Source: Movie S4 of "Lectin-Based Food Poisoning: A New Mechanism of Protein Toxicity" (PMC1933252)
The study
The authors make holes in the plasma membrane of cultured cells and gut tissue, by laser or by scratching, and test whether lectins (carbohydrate-binding plant proteins) affect repair and mucus secretion.

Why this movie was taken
It is one of a set of laser-wounding movies comparing different lectins and calcium conditions. BS-C-1 cells (monkey kidney epithelial line) were treated with the lectin wheat germ agglutinin (WGA); the lectin vehicle was PBS with 1.5 mM calcium. Green is FM 1-43, a dye in the medium that fluoresces only in lipid such as membranes and does not cross an intact membrane; it can reach internal membranes through a hole. White arrows mark the laser sites (6.7 µm circular wounds), made at the second frame. Single panel, confocal, 37 °C. Stated interval 15 s, 5 min in total; the file has 26 frames, so exact timing is uncertain. No printed clock. Scale bar 10 µm.

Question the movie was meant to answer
After laser wounding of WGA-treated cells, where does FM 1-43 staining appear, how far does it extend, and does it stop increasing during the recording?

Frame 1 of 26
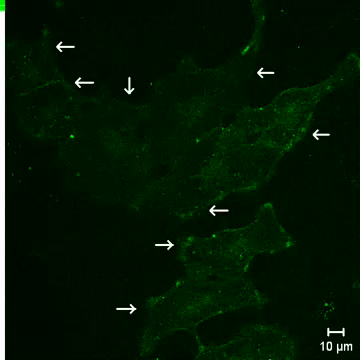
These BS-C-1 kidney epithelial cells are still intact: FM 1-43 lines their free edges and cell-cell borders faintly, with scattered puncta, while the cytoplasm stays dim. That is the expected baseline for a dye that enters the outer leaflet of the plasma membrane but cannot cross it. The puncta could be dye taken up by endocytosis, small membrane folds or adherent debris; one frame cannot separate these. The cells form a spread, loosely joined sheet with free margins, and the eight marked laser sites lie along those margins, where the cells are probably thin.

In other work, a membrane hole lets in external calcium, which triggers exocytosis of internal vesicles, including lysosomes, close to the breach. Their added membrane patches the hole or lowers membrane tension so that it can reseal, usually within seconds to a minute or two. Calcium is present here at 1.5 mM, so the normal trigger should be available. What has been changed is the surface: WGA binds N-acetylglucosamine and sialic acid on glycoproteins, and might crosslink them and hinder fusion or resealing.

The coming wounds test this. If a hole stays open, FM 1-43 should keep entering and staining internal membranes; if it seals, staining should stay local and level off.

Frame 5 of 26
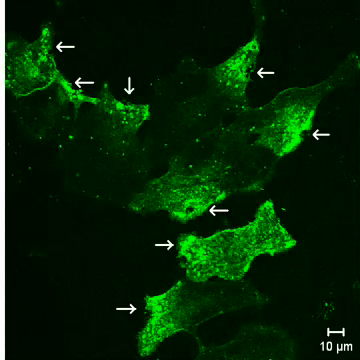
The wounded cells have lost their barrier to FM 1-43, and several have not regained it about 45 s after the laser (nominal timing). Dye stains membrane at all eight sites from the first post-wound frame, then spreads inward as dense puncta and short streaks, probably endoplasmic reticulum and vesicles reached through the holes. The unwounded cell at the bottom of the field stays dim, so entry is through the lesions, not general uptake.

The cells differ. The narrow cell just below the sheet fills end to end; its far end brightens early, before its middle, so this is not a simple advancing front. The cell below it stains mainly at its wounded end. The cell with the third wound on the upper-left margin behaves differently: staining just inside its wound peaks at about 15 s and has already slipped back slightly, as expected if that hole is closing. Elsewhere near the top of the sheet growth pauses between the last two frames, but one frame is too short to show resealing. In the lower cells the signal still grows, favouring continued entry, though dye already inside could also redistribute. One lesion persists as a dark round gap, probably destroyed membrane and cytoplasm; this alone does not prove an open hole.

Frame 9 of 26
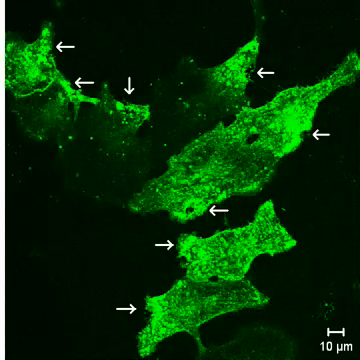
Most wounded cells are still failing to exclude FM 1-43, and over about a minute (nominal) several go from local to whole-cell staining. In the two big cells on the sheet's lower side, dye reaches the parts farthest from each wound, including one cell's long tail, and their stained areas meet at the shared border. The first upper-left cell, already partly stained, nearly doubles its signal and fills. The lowest cell fills later, mostly in the second half of the interval. Since the wound ends stay bright while distant parts brighten, redistribution alone explains this poorly; dye is probably still entering, diffusing through cytosol and binding membranes as it goes.

The response is not uniform. Behind the second upper-left wound, a wedge of cytoplasm beside the wound stains first, then the rest of that cell begins to follow. The upper-right cell spreads only modestly. The third wound remains a local patch, and the zone just inside it gains nothing, as if resealed or confined to a thin lamella. The unwounded cell beneath the lowest wounded one stays dim despite touching it, so filling does not readily cross between them. The round lesion persists.

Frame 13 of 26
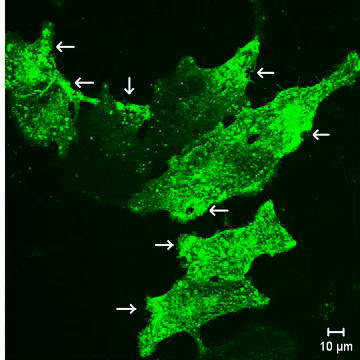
Dye is still invading new territory between roughly 1.75 and 2.75 minutes (nominal) after wounding, so at least two more cells have probably failed to reseal. The cell beneath the second wound on the upper-left margin goes from dim to filled with puncta, taking up more dye in this minute than any other cell. The cytoplasm beside its wound leads, puncta along its far edge follow slightly ahead of the middle, and the gain then slows. That order, with a border that stays distinct from the bright neighbour, points to entry through its own margin wound rather than spread from that cell. The upper-right cell now stains slowly into its opposite lobe, around a dim oval that is probably the nucleus.

The lower cells change less, each gaining roughly 5 to 20%. They are mostly below the display limit, so either entry or the supply of unstained membrane is running down; this does not show that holes have closed. The third wound remains a local patch, and the stain just inside it is lower than at its peak 15 s after wounding, strengthening the case for resealing there. The unwounded bottom cell still excludes dye.

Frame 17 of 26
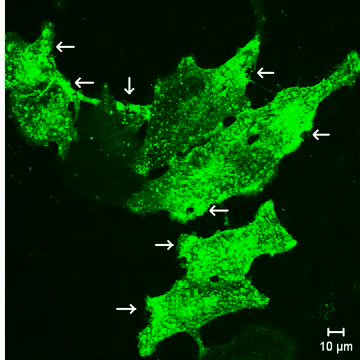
The upper-right cell has now lost its barrier to FM 1-43 throughout its body, so its wound has probably failed to reseal even nearly four minutes (nominal) after the laser. Its total stain rises by about half in this minute, its fastest gain yet. Dye had already advanced from the wound to mid-cell; now the remaining area fills almost together, with puncta at the tip farthest from the wound standing out at about the same time as the haze between. Diffusion through cytosol onto scattered vesicles and membranes would do this. The wound end stays bright while the whole cell gains, which favours continued entry over redistribution alone.

Its neighbour with the third wound still shows only a marginal patch and a dim interior, though it now lies beside a filled cell. That supports independent entry through each cell's own wound, and either sealing or confinement at the third. The other filled cells have not plateaued: most gain another 10 to 35%, without reaching new territory, so they are still taking up dye or still moving it onto unstained membranes. The unwounded bottom cell still excludes dye.

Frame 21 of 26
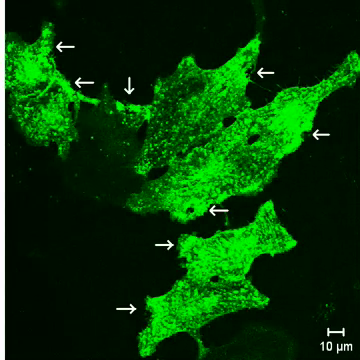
The upper-right cell is still taking on dye, but more slowly: over this minute (nominal) it gains modestly in membrane it had already stained and reaches no new territory. Its puncta and the haze between them strengthen gradually across the middle of the cell, while the wound end stays bright. A hole that is still leaking would do this, but so would FM 1-43 already inside moving onto unstained membranes, so the slowdown does not show that the cell has sealed. The dim oval persists, as expected of a nucleus, whose interior has little membrane for the dye to bind.

The cell with the third wound keeps its bright patch at the margin, and neither the patch nor the interior beside it brightens measurably. A leak large enough to fill a cell, like those on either side, is therefore absent there. The other filled cells barely change over this minute. Filled binding sites, slower entry or late closure could each explain that, and the unwounded bottom cell remains dim, so its barrier still appears to hold.

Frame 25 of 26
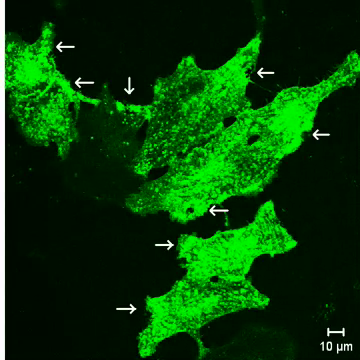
The wounded cells go on accumulating FM 1-43 about five to six minutes (nominal) after the laser, though slowly and without reaching new territory. The upper-right cell gains about as much as in the previous minute, as its puncta and the haze between them strengthen. Most other filled cells also rise by several per cent, so uptake, or dye moving onto unstained membrane, has slowed rather than stopped.

The cell with the third wound is the exception: its interior does not brighten, and the zone just inside its patch stays well below its early peak. An early rise followed by a decline is what the paper's lectin-free cells show in calcium, where staining beside most wounds peaked within about 45 s and then faded. This cell has therefore probably resealed.

Dye has spread through the cells at seven of the eight wound sites, while the unwounded bottom cell stays dim. That pattern fits widespread failure to reseal despite external calcium. Staining stayed local in the lectin-free movie, so inhibition by WGA is the likeliest reason, although one field of each cannot exclude differences between preparations.

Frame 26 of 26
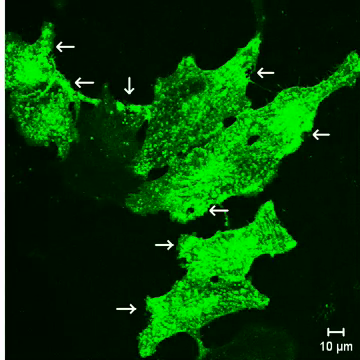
The wounded cells show no clear change over this last interval of about 15 s (nominal). FM 1-43 reaches no new territory, and the small rise in the cell behind the second wound only restores what it had a few frames earlier, so it is no larger than frame-to-frame flicker. The cell with the third wound stays within its recent range and below its early peak.

The movie therefore ends with staining throughout the cells at seven of the eight wound sites, while the third keeps a marginal patch and the unwounded bottom cell still excludes dye. Spread ended once the cells had filled, but their brightness kept creeping up until the last minute. Early resealing would instead have left staining local, so most holes probably stayed open long enough for dye to reach internal membranes everywhere. The slow late rise could come from holes still leaking or from dye settling onto unstained membrane, and cannot show whether any hole eventually closed. Failed repair despite calcium, set against the local staining of the paper's lectin-free cells, fits inhibition by WGA.

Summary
An intact plasma membrane keeps FM 1-43 on the cell's outer surface; a hole lets it reach internal membranes. In other work, external calcium triggers lysosome exocytosis and reseals pore-wounded cells in under about 30 s (PMC4814109). Here WGA-treated BS-C-1 cells were wounded at frame 2 in 1.5 mM calcium. Times after wounding are nominal at 15 s per frame; a 5 min total would make them about a fifth shorter.

Before wounding (frame 1), dye marked only edges and puncta. It stained all eight sites in the first post-wound frame and by 45 s had started inward. By 1.75 min (frame 9) the lower cells and the first upper-left cell were stained widely. The cell behind the second wound filled at about 2–3 min, and the upper-right cell by 3.75 min (frame 17). After that no new territory was stained, but brightness crept upward. By 6 min (frame 26) only the cell with the third wound kept a mainly marginal patch, while the unwounded bottom cell stayed dim. Most holes therefore probably stayed open for minutes. In the paper's lectin-free movie in calcium, staining stayed beside the wounds, so WGA probably hindered repair.

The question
Largely answered. Staining appears first at the wounds, then extends through internal membranes to the far ends of the cells at seven of eight sites. Frames 1, 9 and 17 show this extent clearly, and the cell with the third wound is the exception. Spread into new territory stops by about frame 17, but staining does not clearly stop increasing: total stain over the field rises by roughly another eighth between frames 17 and 26, in most filled cells. The lectin-free cells differ: their stained area peaked about 30 s after wounding and then shrank. Without calcium, cells kept gaining dye to the end. WGA-treated cells thus resemble the failed-repair case, though this rests on one field per condition. The movie cannot tell whether the late slowing reflects partial closure or filling of the available membrane; the display is saturated only in the brightest patches.

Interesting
First, the cell with the third wound keeps a dim interior through frame 26 while cells on both sides fill. Staining just inside its wound peaks about 15 s after the laser and then falls by about a quarter or more of its rise, as most lectin-free wounds do. It has probably resealed; a thin, poorly connected lamella could also confine dye but does not by itself explain the fall. Adding a second impermeant dye late would test for an open hole; labelled WGA would show whether this cell bound less lectin. In toxin-wounded NRK cells, trimming surface proteins with protease improved resealing (PMC4814109), so a surface crosslinked by lectin is a plausible obstacle.

Second, the filling times differ widely. The narrow cell reaches half its final stain about 40 s after wounding, the upper-right cell only after nearly 3 min. Larger cell volume, smaller holes or partial closure could each slow filling. Measuring hole size and cell volume together would separate these.

Third, in the narrow cell the end farthest from the wound brightens well before the middle, from the first post-wound frame. I am confident of the order there; in other cells the far end leads the middle only slightly or not at all. That end may be thin or rich in membrane near the focal plane, or may have been damaged separately. Faster z-stacks with ER and lysosome markers would test it.

